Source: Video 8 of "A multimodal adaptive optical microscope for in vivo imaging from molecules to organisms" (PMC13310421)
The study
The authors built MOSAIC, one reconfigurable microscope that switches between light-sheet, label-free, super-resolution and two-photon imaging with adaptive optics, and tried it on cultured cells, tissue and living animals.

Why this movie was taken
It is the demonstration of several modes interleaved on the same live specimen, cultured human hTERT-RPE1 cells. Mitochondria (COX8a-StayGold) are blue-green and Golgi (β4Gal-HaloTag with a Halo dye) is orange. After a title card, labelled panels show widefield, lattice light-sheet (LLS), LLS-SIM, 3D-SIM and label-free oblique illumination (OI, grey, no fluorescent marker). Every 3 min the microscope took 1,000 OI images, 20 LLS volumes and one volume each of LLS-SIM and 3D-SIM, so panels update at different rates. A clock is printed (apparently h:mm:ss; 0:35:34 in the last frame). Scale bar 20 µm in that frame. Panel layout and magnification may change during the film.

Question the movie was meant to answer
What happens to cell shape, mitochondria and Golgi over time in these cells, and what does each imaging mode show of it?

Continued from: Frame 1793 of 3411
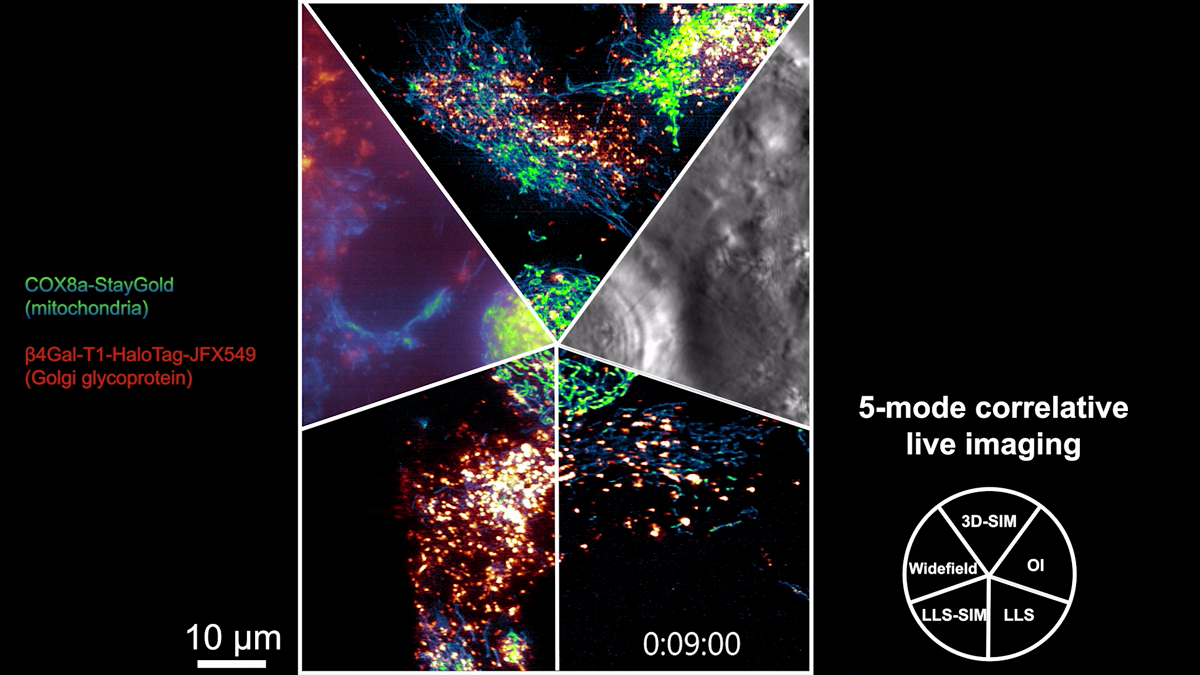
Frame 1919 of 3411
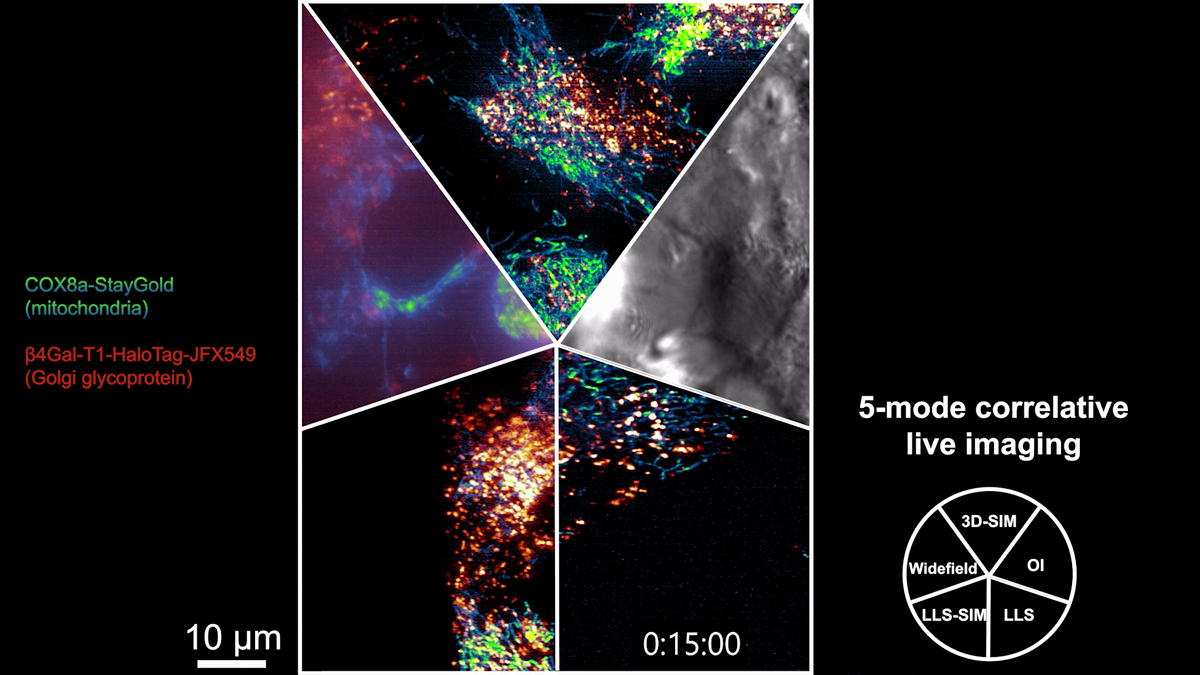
The rounded cell now appears to divide. To 0:11:51 its mitochondria still form one convex basket around the point where the wedges meet. By 0:12:09 the widefield outline is pinched, 3D-SIM holds a rounded mass on one side, and LLS holds a separate-looking lobe of long tubules on the other. By 0:15:00 that lobe has largely left LLS, while the 3D-SIM mass stays round. This fits anaphase elongation and furrowing, which RhoA-driven actomyosin normally powers; each wedge shows only part of the cell, so the furrow itself is not seen. The mitochondria remain tubular, and β4Gal-T1 puncta lie among them in 3D-SIM.

In OI the concentric bands give way by 0:12:09 to irregular, steep relief, and by 0:15:00 to two bright flanks with a dimmer stretch between, as two adjoining bodies would give.

The neighbours move in different directions: the upper one's mitochondria and puncta become more compact and shift away from the lower one, whose puncta regroup the other way while staying dispersed. This is crawling or retraction rather than a shared displacement of the field.

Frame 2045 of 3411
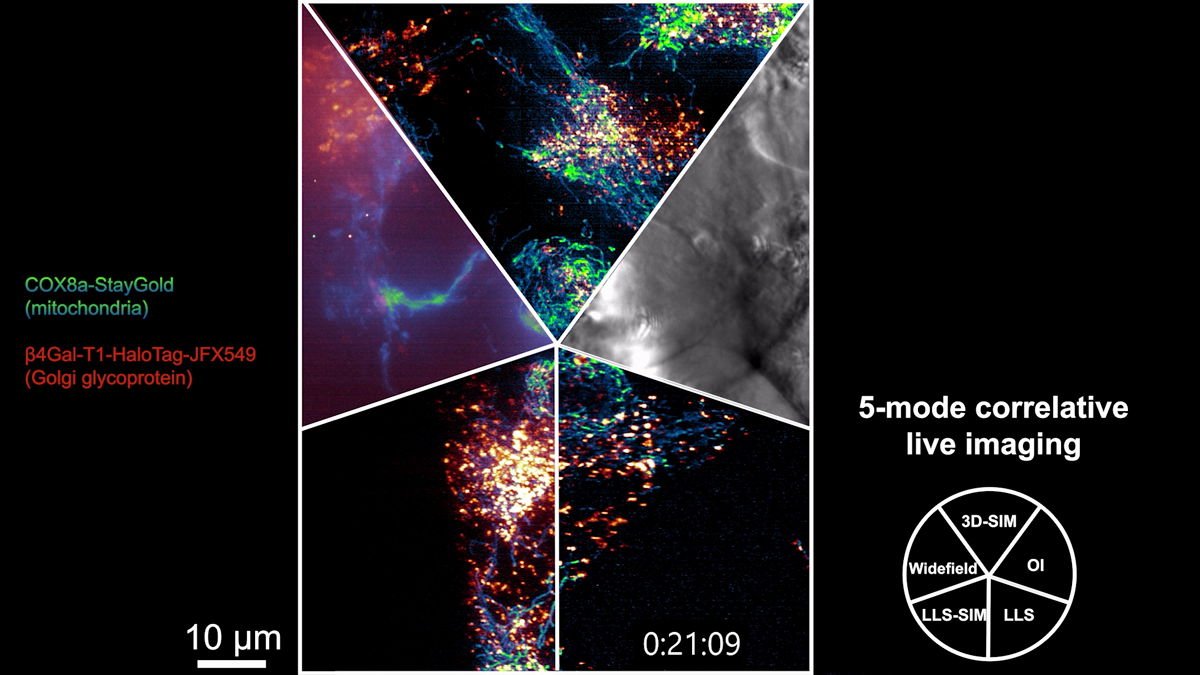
The dividing cell is now two bodies held in different wedges. In 3D-SIM the upper daughter is a compact ball of curved tubules, and its β4Gal-T1 puncta gather from a central scatter into a one-sided cluster by 0:18:00. The lower daughter returns to LLS by 0:21:09 as a separate arc of tubules around a clear centre, with part of it in LLS-SIM. OI shows a dark notch between two bright flanks, at the place where the bodies meet. Mitochondria wrapped around re-forming nuclei would give such shapes, though no chromatin marker confirms it.

The upper neighbour gathers its organelles asymmetrically: its mitochondria and puncta draw in at 0:18:00 and again by 0:21:09, and the mass moves about 5 µm while the upper daughter hardly moves. A strand of long tubules still trails along one process. Crawling with a lagging tail fits, with actomyosin and dynein as likely drivers, but the cell's edge is unmarked.

In OI, lines converge on a dark point at a corner of the smooth area, probably meeting cell borders. The lower neighbour's puncta remain dispersed but cluster more tightly.

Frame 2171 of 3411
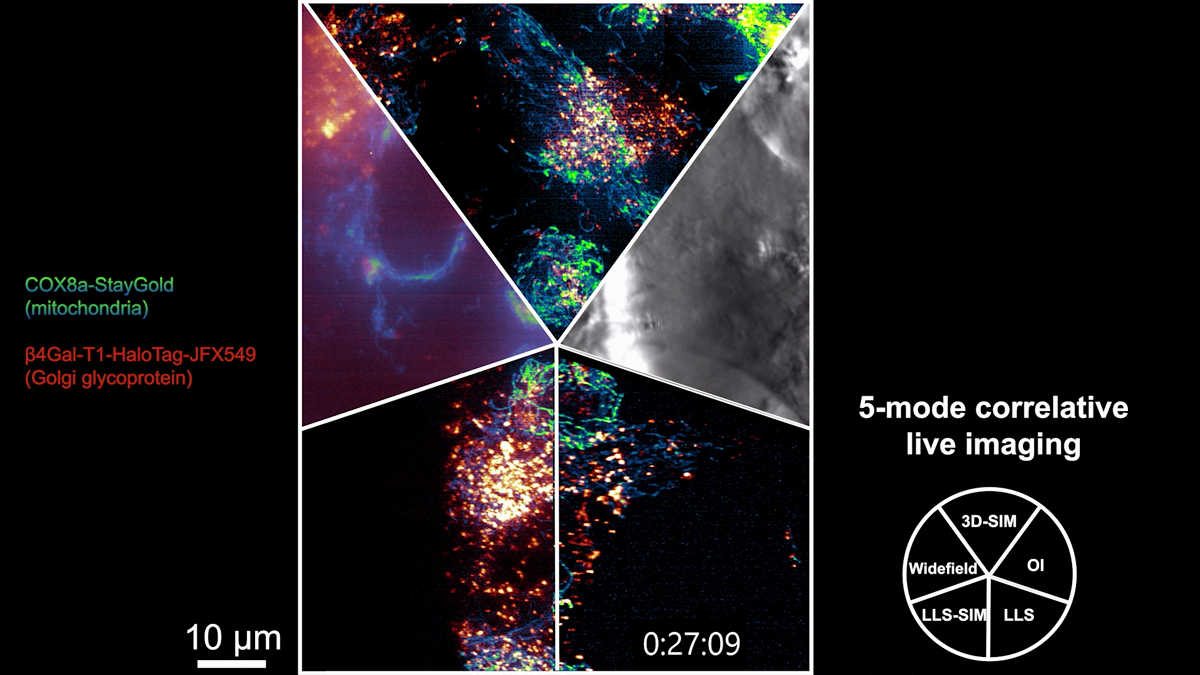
The two daughters keep long, curved mitochondrial tubules. LLS now shows the lower daughter's tubules circling most of a clear centre, probably a re-forming nucleus, while the upper daughter stays a compact ball in 3D-SIM with its β4Gal-T1 puncta in one cluster. The lower ring's outer rim looks beaded by 0:27:09, but thin-sheet cuts through bent tubules could do that, so I would not call it fission. In OI the two bright flanks draw into one nearly continuous band, probably by cortical reshaping or tilting.

The lower neighbour's outlying β4Gal-T1 puncta thin out along the organelle-free area, while its mitochondria-rich process persists. Inward transport or retraction is plausible. The dense upper cell's mass withdraws from the upper neighbour, probably by crawling or contraction, while that neighbour's puncta stay gathered.

In widefield, a mitochondria-filled strand goes from a thick, kinked bundle to a thinner, smooth arc. Tubules may be redistributing along a process under tension, though focus could contribute. The lines that converged in OI are no longer seen in its wedge.

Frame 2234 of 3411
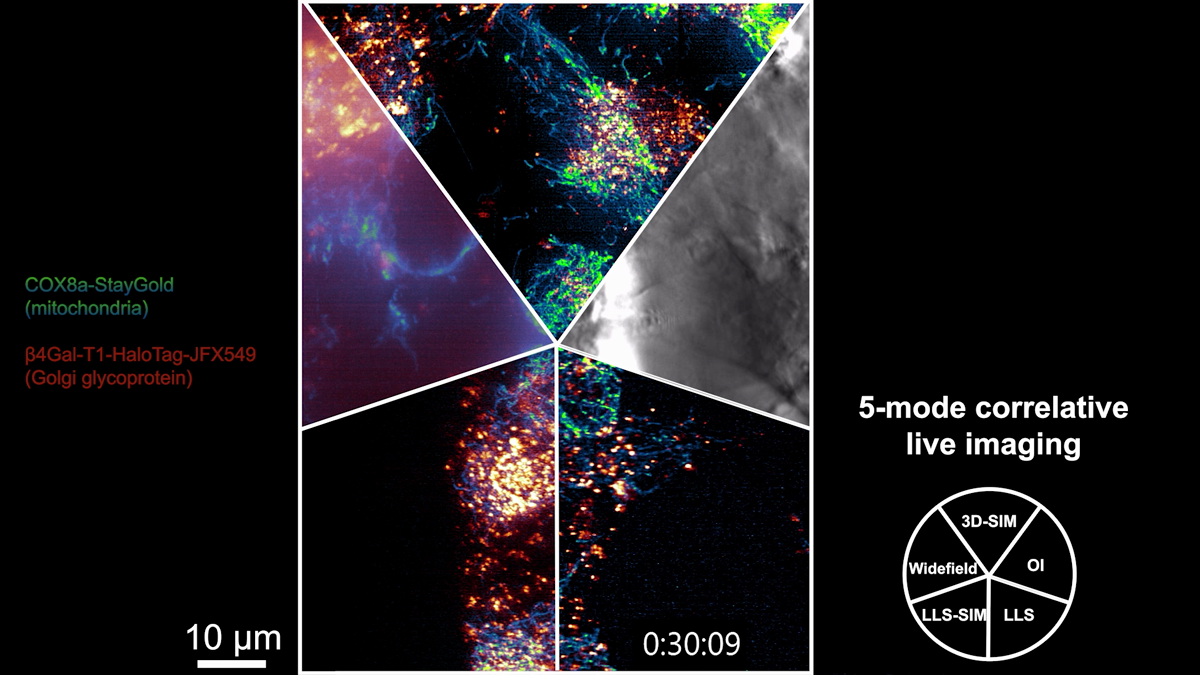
The lower daughter keeps a tubular mitochondrial ring, and LLS argues against fission: the rim that looked beaded at 0:27:09 appears as longer, continuous arcs around 0:28:43. Recovery that quick better suits tubules curving in and out of the thin sheet, although fusion cannot be excluded. At the 0:30:09 update its ring extends lower and a tubule crosses the clear centre, while its LLS-SIM part becomes faint and sparse, so a small change in height or tilt is likely. The upper daughter's tubules and clustered puncta stay beside the bright OI flank in 3D-SIM.

In widefield, the mitochondria-filled strand keeps its arc but becomes shallower, while a trailing branch becomes a separate-looking, star-shaped patch. A process may be retracting or redistributing its tubules; defocus could also hide the link. The upper neighbour's organelles stay compact in 3D-SIM, whereas more β4Gal-T1 signal enters widefield at the field's edge, probably from another cell. The lower neighbour's central puncta look tighter in LLS-SIM but remain dispersed, without a visible ribbon.

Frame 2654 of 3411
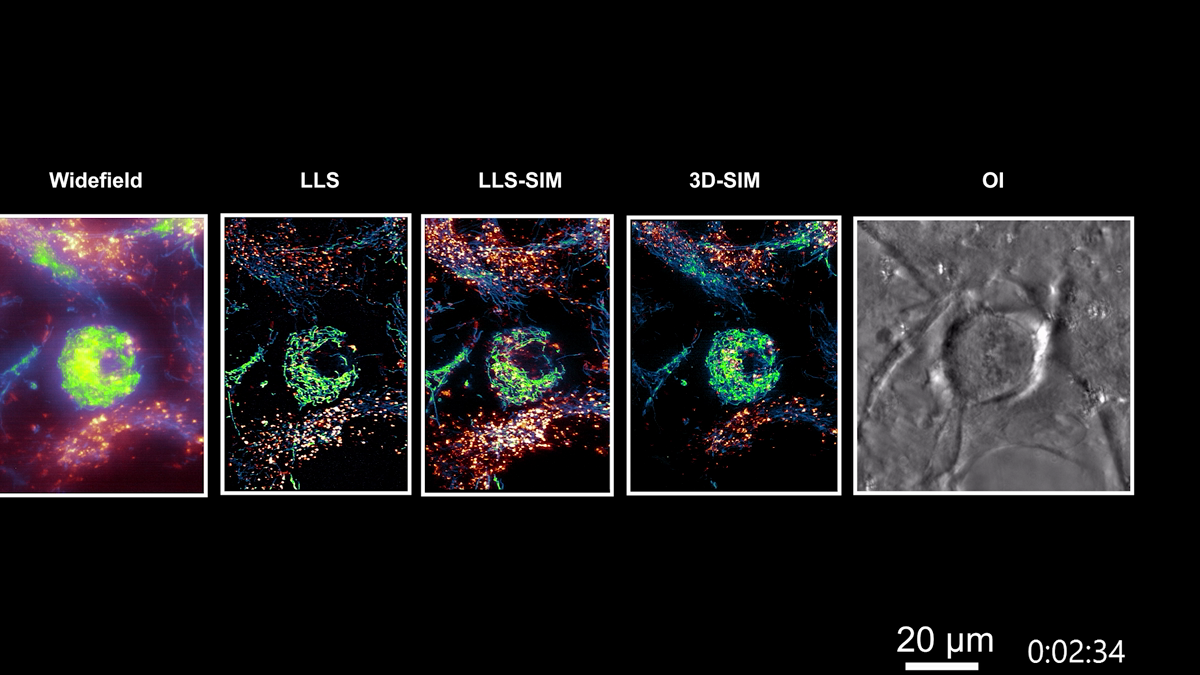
The two daughters stay separate to the end of this first playback, at 0:35:51. At the 0:33:00 update LLS and LLS-SIM show long, parallel tubules curving across and under the lower daughter's clear centre, and the upper one stays a compact ball in 3D-SIM. In widefield, the separate mitochondrial patch thins into a short strand while the nearby mass becomes denser, consistent with tubules moving within a process.

The recording then restarts with all modes side by side, so the return to one large ring and to widely spread neighbours is the starting state and not recovery. By 0:02:34 the cells have changed little. The rounded cell is again a single granular disc in OI, slightly larger than its basket, with thin strands running toward its neighbours. Its clear zone, read together with the division that follows it in the first playback, was probably a spindle region rather than a nucleus.

The smooth domed area below it is about 40 µm across. It matches the lower neighbour's organelle-free void and is too large for a nucleus, so a thin lamella or bare substrate fits better.

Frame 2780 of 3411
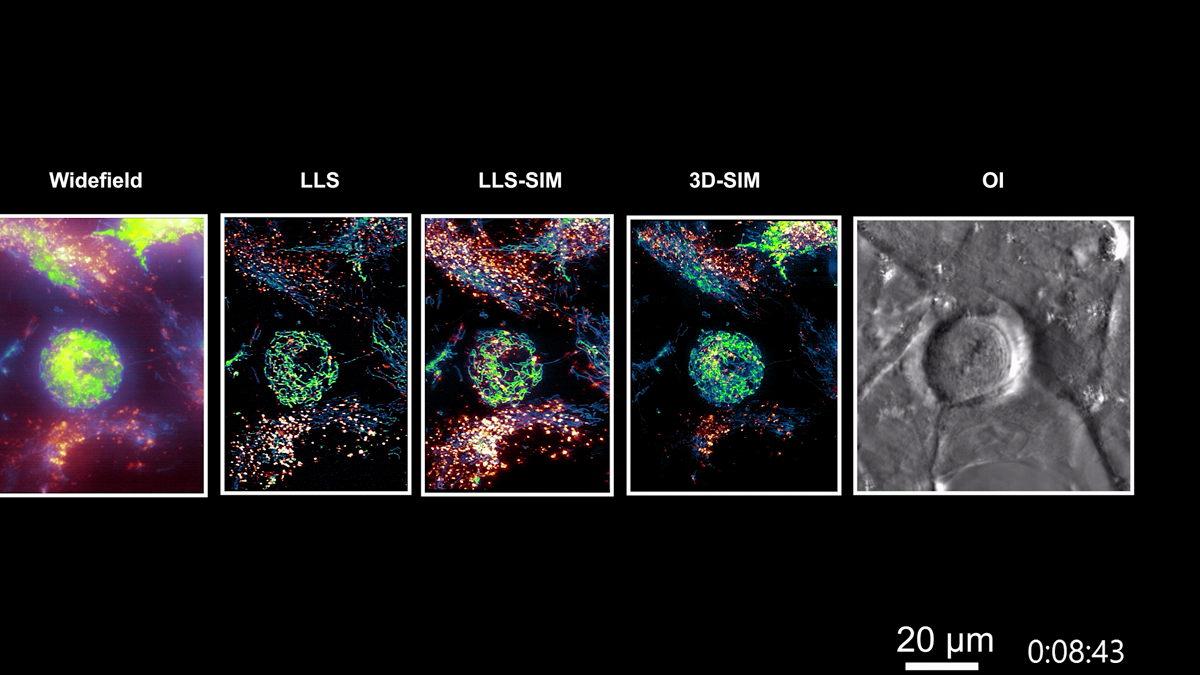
The rounded cell's mitochondria come to cover much of the clear zone they had encircled. Widefield, LLS, LLS-SIM and 3D-SIM all show it shrinking at 0:02:51 and further near 0:06:00, with long tubules crossing its margin and β4Gal-T1 puncta grouped within the basket, whose diameter stays about 20 µm. Agreement between light-sheet and widefield-based modes makes a sampling effect less likely. If this is mitosis, mitochondria may be spreading over the spindle region: in HeLa cells, metaphase mitochondria detach from microtubules and are moved by actin (PMC11076292). A basket tilting so that its wall lies in front would look similar. Neither looks like fission, and the cell is still single at 0:08:43.

Its surface changes at the same updates: the ragged OI rim becomes a smooth, broad band, probably through cortical change or tilting. The interior stays granular, and dark lines running outward look like borders between neighbours.

The dense upper cell appears again, now with a bright, steep lobe in OI at the field edge, which favours a bulky cell moving into view. The rounded cell and the lower neighbour shift the same way while the upper neighbour moves little after 0:02:51, so cells move past one another.

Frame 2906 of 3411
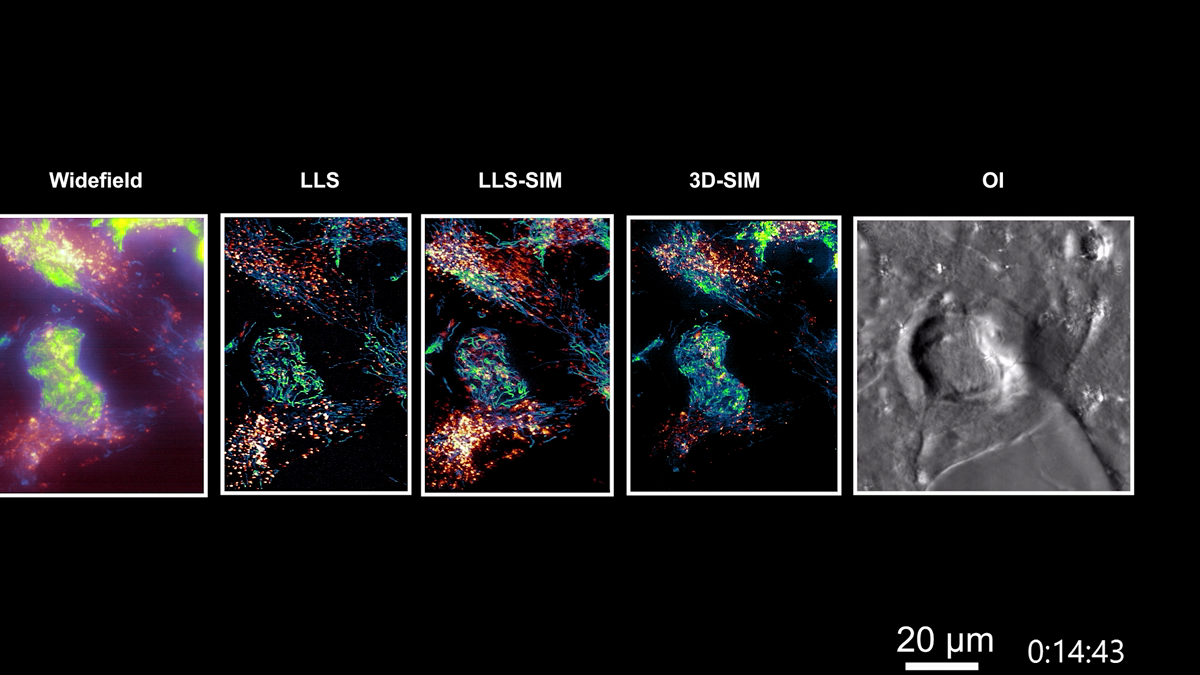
The rounded cell now divides. At 0:09:00 its mitochondrial basket has filled in and is slightly oval; at 0:11:51 it is about 26 µm long with two lobes joined at a broad waist, clearest in widefield and 3D-SIM and also visible in LLS-SIM. This fits anaphase elongation followed by furrowing, in which RhoA-driven actomyosin normally pinches the cell between separating chromosomes. Both lobes hold tubular mitochondria, so division here did not require complete fragmentation. β4Gal-T1 puncta lie in both, with more in the upper lobe in 3D-SIM.

The waist cannot be followed between 0:11:51 and 0:14:43, because widefield and both SIM views hold one volume; LLS keeps playing and shows no further narrowing, but its burst is probably brief. Completion is not shown. OI gains steep relief at 0:12:09, suggesting cortical reshaping, without two distinct lobes.

The lower neighbour changes at the same update: its border against the smooth area becomes a straight diagonal, and the smooth area widens upward by more than 10 µm. Retraction of that cell would explain it, as its puncta also shift away. Without chromatin or furrow markers, a non-mitotic constriction remains possible but less likely.

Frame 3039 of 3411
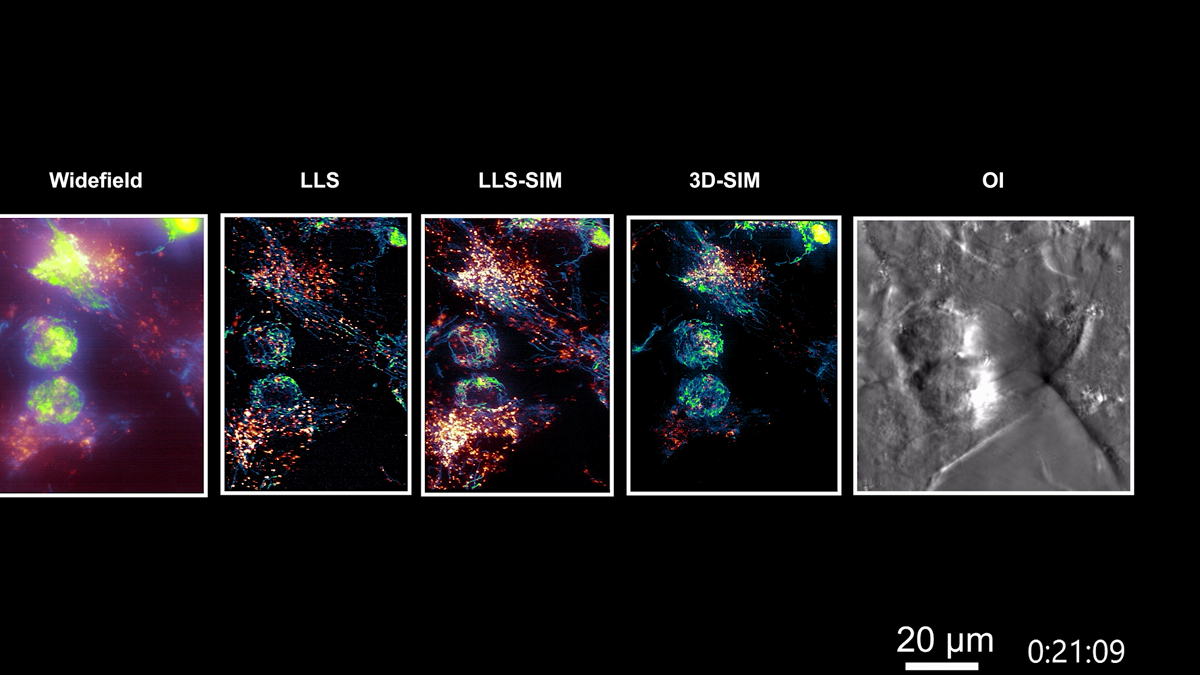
The rounded cell completes most of its cleavage and becomes two round daughters, which turns mitosis from the likely reading into the firm one. At the 0:15:00 update the baskets meet only at a narrow point and OI shows a notch between two bodies; by 0:18:00 a mitochondria-free gap of about 2–3 µm separates them and the notch is a clear cleft. Furrowing from a broad waist therefore took one or two imaging cycles. The bodies still abut, so the gap probably spans their cortices and an intercellular bridge; abscission is not shown.

Both daughters inherit tubular mitochondria in similar amounts, in baskets about 12 µm wide with centres 15 µm apart. The β4Gal-T1 marker looks less even: in 3D-SIM the upper daughter has a larger cluster, while the lower has a small patch facing the cleavage site. Other work places a smaller Golgi ribbon near the midbody after telophase (PMC4679863), which this patch could be, but different heights may hide part of the lower cell's share. That cell is almost missing from LLS-SIM at 0:15:51 but present in 3D-SIM.

The lower daughter already shows a clear centre in 3D-SIM at 0:15:00, ringed in LLS by 0:21:09, likely its chromosomes or re-forming nucleus. Neither daughter has visibly respread.

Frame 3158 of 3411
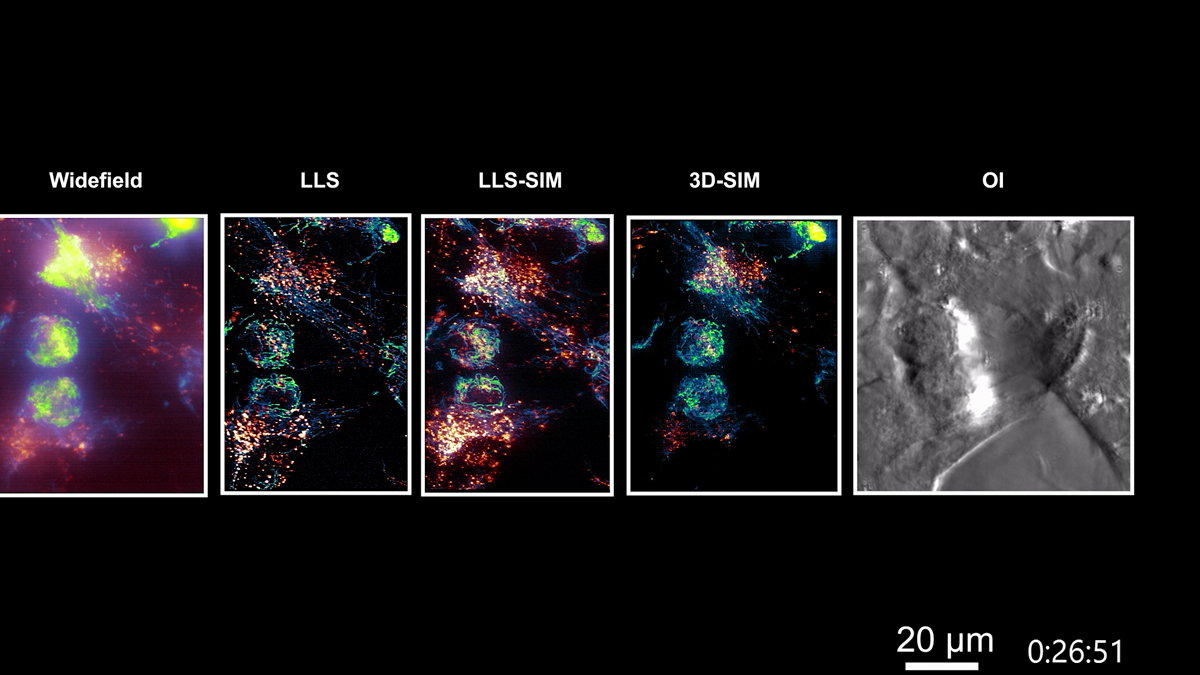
The two daughters appear to be in a slower post-cleavage phase: they stay round and side by side while their organelles rearrange inside them. From about 0:24:00 the upper daughter's mitochondria in LLS-SIM form a lopsided crescent around a clear area. The lower daughter goes from a cap to an oval ring there, but LLS had already shown that ring at 0:21:09, so a change in imaged depth explains much of it. Both patterns suit mitochondria wrapping re-forming nuclei. The tubules stay long.

The β4Gal-T1 puncta differ between the two. In 3D-SIM the upper daughter's lie mostly in one cluster beside the clear area, slightly more compact than at 0:18:00, as early Golgi reassembly could give; individual puncta are still distinct, so a continuous ribbon is not shown. The lower daughter keeps a small patch facing its sister and scattered puncta.

In OI the bright flanks nearly join at the 0:24:00 update and stay so through 0:26:51, more likely cortical reshaping or tilting than refusion. Respreading, bridge loss and abscission are not visible. The smooth OI area below spans roughly 50 µm and matches a region nearly free of labelled organelles; a thin lamella or bare substrate fits.

